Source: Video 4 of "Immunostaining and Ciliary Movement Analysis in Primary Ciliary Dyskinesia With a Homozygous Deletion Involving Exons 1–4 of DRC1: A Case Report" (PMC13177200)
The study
The authors examine a 29-year-old man with primary ciliary dyskinesia, an inherited disorder of cilia, who carries a homozygous deletion in DRC1, a gene for a subunit of the nexin-dynein regulatory complex of the ciliary axoneme. They use genetic testing, electron microscopy, immunofluorescence and high-speed video microscopy of airway cilia. For the video analysis, cells were grown in air-liquid interface culture, to look at ciliary motion without secondary damage from inflammation or infection.

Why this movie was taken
It is a normal-control recording, to be compared with the patient's cultured cells. It shows cultured ciliated cells from normal controls, recorded from the side; a companion movie shows control cells from the top. It is a single-panel, high-speed transmitted-light recording with no fluorescent marker described, so colours do not report any molecule. The file has 480 frames of 280 by 290 pixels. Frame rate, playback speed and scale are not stated, and no clock or scale bar is printed.

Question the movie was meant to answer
How do the cilia of control cells move when seen from the side, in beat frequency, amplitude and waveform?

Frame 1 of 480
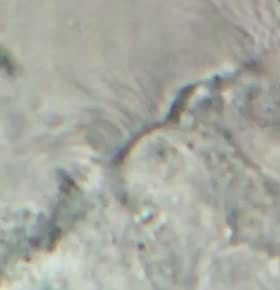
These are airway epithelial cells from a healthy control, seen edge-on, with multiciliated cells extending motile cilia from their apical surface into the fluid above. Each cilium is built on a basal body anchored beneath the apical membrane and, in normal airway, contains a 9+2 axoneme. Dynein arms slide neighbouring doublets past one another, and the nexin-dynein regulatory complex, which includes DRC1, links the doublets and helps turn that sliding into controlled bending. A normal cilium makes a fairly straight, fast power stroke and then a more curved recovery stroke; neighbours offset in phase form metachronal waves that move fluid and mucus. The side view exposes this bending plane, so the control's amplitude and waveform can be set against those of cells lacking DRC1.

Here the apical border forms a dark, uneven line over granular cell bodies, probably combining the membrane edge with the dense basal-body zone. Fine cilia fan out from the domed cell in the middle and from its neighbour at the upper end of the border, while those toward the lower end arch over. The cilia therefore hold different bends at one instant, consistent with different phases of the beat, but a single frame cannot show stroke direction, frequency or even that they are moving.

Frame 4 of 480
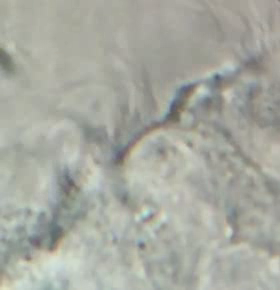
The cilia are actively beating: over three frame steps, those on the middle domed cell swing from leaning toward the lower end of the border to standing nearly upright, moving progressively rather than flickering. Cilia on the upper neighbour straighten in the same sense. The apical border and cell bodies stay in place, so the axonemes are bending from anchored basal bodies rather than being carried by cell movement.

This swing implies dynein-driven doublet sliding, which the nexin-dynein links probably help convert into a large, ordered bend. Toward the lower end, the shafts rise steeply but arch over, their tips still trailing toward that end. A base moving ahead of its tip would fit a bend travelling outward in a recovery stroke, but drag during another phase could look similar. The contrast with the straighter cilia higher up supports a phase offset between neighbours; a full cycle is still needed to identify the strokes or a metachronal wave.

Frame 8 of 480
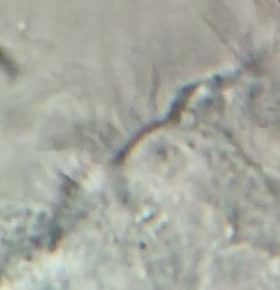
The cilia are at different points in their cycle along the border. On the lower flank of the domed cell, a bundle that lay over toward the lower end rises, standing steeply by frame 6 with its distal part still hooked back. By frame 8 the cilia there lean and arch toward the lower end again, so that group has turned and is part-way down. The bent shape during the rise supports a recovery stroke toward the upper end, with the return as the power stroke, although overlapping cilia prevent following one shaft throughout.

Nearer the crest, cilia come upright over the first couple of frames and then stay nearly so, turning one or two frames after the flank. On the upper neighbour, a straight cilium leans toward the lower end, as a power stroke in that direction might look. Switching bend direction probably requires activity to shift between dynein sets on opposite sides of the axoneme, with the nexin-dynein complex helping regulate them. The staggered timing strengthens the case for a phase offset, but not yet for a travelling metachronal wave.

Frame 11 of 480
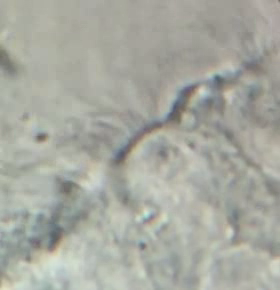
The cilia on the domed cell now sweep together toward the lower end of the border. Those near the crest stand almost upright at frame 8, lean over by frame 9, and by frame 11 lie as a fan of long, low, gently curved shafts; the lower flank, which turned first, is lower still. This large swing could be a power stroke passing into its end, though the curvature keeps the stroke assignment provisional. On the upper neighbour, the straight leaning cilium holds its angle through frame 10 and is then lost, perhaps starting its recovery or leaving focus, so the two cells remain out of step.

The fluid also moves: a suspended particle beyond the tips drifts away from the dome and toward the lower end while sharpening from a diffuse ring, so it also moves through depth. Its path is consistent with cilia-driven flow in that direction, but one particle cannot establish net transport.

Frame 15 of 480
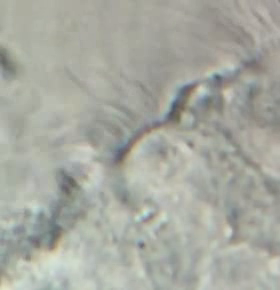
The domed cell's beat is turning from its sweep toward the lower end into the return. The lower flank reverses first: its cilia lie flattest at frame 12 and are lifting by 15, with shafts still strongly arched. Crest cilia near the upper shoulder go on leaning until about frame 14 and only begin to lift at 15, so the crest follows the flank by one or two frames. A bent shaft rising base-first would fit recovery toward the upper end, with bending passing outward as the active dynein set switches, though fluid drag on trailing tips could give the same shape. The upper neighbour's long, curved cilia are still sweeping down toward the lower end, so that cell lags the dome.

The crest cilia have returned to about the lean they had in the opening frames, suggesting a cycle of roughly 14 frames, though its frequency cannot be given without the frame rate.

The particle stalls, then blurs and shifts slightly back toward the dome before disappearing. This weakens the case for steady flow: the fluid may oscillate with each stroke, or the particle may simply have moved in depth.

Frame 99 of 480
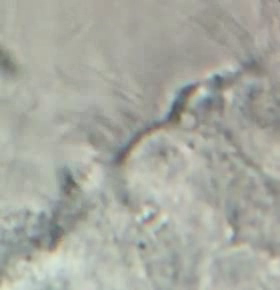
The control cells are sustaining a regular beat, with similar swing and no sign of fatigue. The domed cell's cilia again lean toward the lower end, tips trailing, much as at frame 15 and roughly six 14-frame cycles later, which strengthens the period estimate. In the latest cycle, crest cilia rise from a lean at 86 to upright by 89–90, stand until about 92, and take until about 98 to reach their lowest lean. The return is thus at least as quick as the sweep, so speed does not mark the sweep toward the lower end as the power stroke. The hooked flank shafts at 88–90, tips trailing as they rise, still look like a recovery bend; shape and speed therefore point different ways. The flank starts down by 91 and is flattest at 97, again just ahead of the crest.

The upper neighbour's cilia leaned lowest near 96–97 and are already rising, whereas at frame 15 they were still descending, so its phase relative to the dome has shifted; the cells seem loosely coupled rather than locked.

Two particles sharpen as the fan comes low, edge back toward the dome and vanish by 99. If one is the earlier particle, this favours back-and-forth motion, perhaps in tethered mucus, over steady transport.

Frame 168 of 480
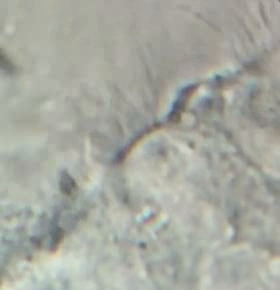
The domed cell keeps its beat about five cycles on, but the upper neighbour has fallen out of step with it. The dome's lower crest forms its low fan at 163, again close to the 14-frame rhythm. The upper neighbour's beat is irregular after frame 100; its lowest leans near 142 and 157 come four or five frames after the dome's, and at 163–166 its cilia stand while the dome's lie low, almost half a cycle apart. Shafts at the dome's upper shoulder also stand at 163–165 above the low fan, so coordination is looser within the dome too. This supports loose coupling, in which neighbouring cells can slip.

In this cycle the cilia are steep around 157, the flank is strongly arched on the way down by 161, and the lower crest stays low until 166 before rising quickly; at 168 it stands more upright than at 154. That again gives no support for a power stroke toward the lower end from speed alone.

A dark tuft on the border below flattens at 161–166 and rises by 168, perhaps bundled cilia beating or being dragged along. The two particles again move outward, edge back and vanish, strengthening the case for fluid or tethered mucus that oscillates in place rather than being carried away.

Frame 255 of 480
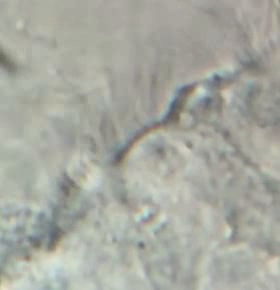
The control cells keep a regular, large-amplitude beat, and dynein-driven bending shows no decline about six cycles on. Cilia on the domed cell take nearly the same shape at 241 and 255, confirming a 14-frame cycle. They stand at 241, sweep into a low fan by 245, lie lowest until about 249–250, then swing up in about four frames to stand again by 254, with flank shafts hooked on the way at 250–253. The upswing is at least as fast as the downswing, while its hooked shape is what a recovery stroke should show, so which stroke is the power stroke remains open.

The upper neighbour has come back into step: since about frame 188 its lowest leans have fallen within a few frames of the dome's, and near 245–251 the two lie over together. Along the lower border the tuft flattens by 243, the flank by 247 and the crest last. This order suggests a metachronal wave travelling from the lower toward the upper end, probably through fluid coupling, though the groups are few.

The two particles reappear at 245–248 and vanish by 250; a cilium reaches close to one at 248, so they may be tethered to mucus or cilia rather than carried by flow.

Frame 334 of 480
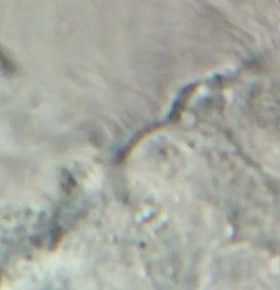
The control cells still beat with a stable period and swing. The domed cell's cilia hold almost the same lean at 320 and 334, and their upright posture at 325 resembles that at 255, five 14-frame cycles earlier. Crest cilia rise from their lean at 319–320 to upright by 324, stand until about 326 and lie in a low fan by 331–332. The two swings thus take similar times, with strongly arched shafts at 322–323 during the rise, so shape suggests recovery toward the upper end but speed does not confirm it.

The dark tuft below the dome now shows fine parallel shafts at 325–327, so it is probably a bundle of cilia beating on another cell. It flattens by 328, the flank by 331, the crest by 332 and the upper neighbour by 332–333; at 334 the tuft is rising while the dome's cilia remain inclined and the upper neighbour's lean low and straight. This strengthens the phase order suggesting a wave from the lower toward the upper end.

The two particles sharpen at 329, edge back by 332 and vanish by 334. Such faithful return each beat argues against free transport; they may be tethered material, or even ciliary tips crossing focus.

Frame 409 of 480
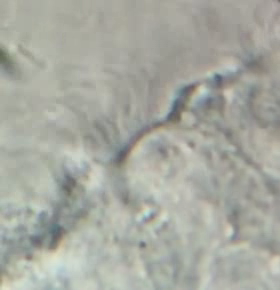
The control cells keep a nearly unchanged beat about five cycles on, and over this stretch the groups hold their relative timing. The ciliary posture and tuft at 334 resemble those at 404, again giving a period near 14 frames. At 409 the dome's shafts are slightly less advanced than at 395, so single cycles still vary.

The tuft is lowest near 399, the lower flank by 402, the crest by 403 and the upper neighbour leans lowest near 404. Since 334 the upper neighbour has stayed within two frames of the dome's beat, so the two cells are now in step; with the slip seen by 168, the coupling looks intermittent, strong enough to hold for many beats but not permanently. The order strengthens the case for a wave from the lower toward the upper end, probably sustained by fluid coupling.

The two particles reappear at 399–400 and vanish by 404, again in step with the beat, arguing against net drift. Intact nexin-dynein links probably support this large bending; in another patient, a homozygous DRC1 deletion reduced beat amplitude without significantly changing frequency (PMC9298917).

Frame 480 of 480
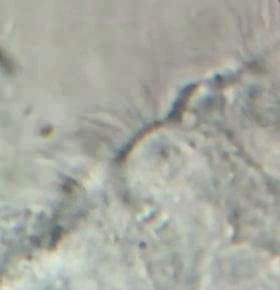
The control cells finish the recording with an intact, repeating beat: the domed cell's cilia at 480 nearly match their shape at 466, one 14-frame cycle earlier. Its crest cilia stand at 477–478 and are curving over toward the lower end by 480. In the preceding cycle they remain low until about 472, then come upright by 475, with nearby flank shafts deeply hooked at 475 and straighter by 477. The rise is quick as well as bent, so the stroke that drives fluid is still not settled, but the repeated shape implies that dynein activity still switches in a controlled sequence.

The lower flank and upper neighbour lie lowest together near 470–471, and the tuft, flat from about 467 to 470, does not clearly precede the flank. This cycle therefore adds little to the case for a wave from the lower toward the upper end.

The two particles again sharpen, edge back and vanish by 473, then reappear at 480: local oscillation, not demonstrated transport. Beat frequency in hertz still needs the frame rate.

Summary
Control airway cells anchor many motile cilia at their apical border, where dynein-driven doublet sliding becomes bending, with nexin-dynein links probably helping to control it. The domed cell's cilia rose by frame 4, swept into a low fan by 11 and were turning back by 15. This cycle repeated with similar shape and swing at 241–255, 320–334 and 466–480. The darker particle sharpened 34 times from frame 12 to 471, giving a period of about 13.9 frames, individual beats taking 13–15. The sweep toward the lower end was no faster than the return, usually a little slower on the dome, while the return was the more bent. Shape suggests a power stroke toward the lower end, speed does not, so its direction is unsettled. The tuft and lower flank led the crest by about one to two and a half frames, consistent with a metachronal wave from the lower toward the upper end. The upper neighbour kept step with the dome for most of the movie but slipped out of phase between about frames 100 and 190. Cell bodies stayed in place and the beat did not slow. Directed fluid transport was not demonstrated.

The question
The movie answers this partly. Waveform: crest cilia go from nearly upright to a low fan (241–245, 326–332) and swing back in about four frames (250–254, 472–475), the shafts arched or hooked as they rise. Overlapping cilia prevent tracing one shaft through a cycle. Amplitude is large and sustained: the average shaft direction swings about 40° on the crest and 55° on the flank each beat, a lower bound because overlapping shafts are averaged. Frequency is regular, one beat per roughly 13.9 frames; hertz would be the acquisition rate divided by 13.9. In the companion side view of the patient's cells, cilia stay near one posture: by the same measure shaft direction varies by about 10–20°, against 55–80° here, with no comparable rhythm. This fits the reduced amplitude reported with another DRC1 deletion (PMC9298917), but it compares one field with one field, and frequencies cannot be compared without acquisition rates.

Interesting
1. The upper neighbour falls out of step with the dome between about 100 and 190, almost half a cycle apart at 163–166, then keeps within a few frames of it to the end. Coupling between cells, perhaps through fluid, may be strong enough to hold timing but weak enough to slip. I am confident of the slip, unsure of its cause. Longer recordings of paired cells, with raised medium viscosity, would test it.

2. The order tuft, flank, crest suggests a wave toward the upper end. It would be antiplectic if the power stroke points to the lower end and symplectic if it points the other way. Confidence in the order is moderate, since the groups are few and one late cycle does not show it; confidence in the type is low. Tracer beads giving the net flow direction, with phase mapping from the top, would settle it.

3. Two particles return almost every beat, yet the darker one's return position wanders by more than any drift of the cells, shifting away from the lower end near 150–200, back, then away again after about 430. They may be mucus or debris tethered to cilia. I am confident of the recurrence, unsure of the cause; tips crossing focus remain possible. Washing or mucolytic treatment, with refocusing, would separate these.

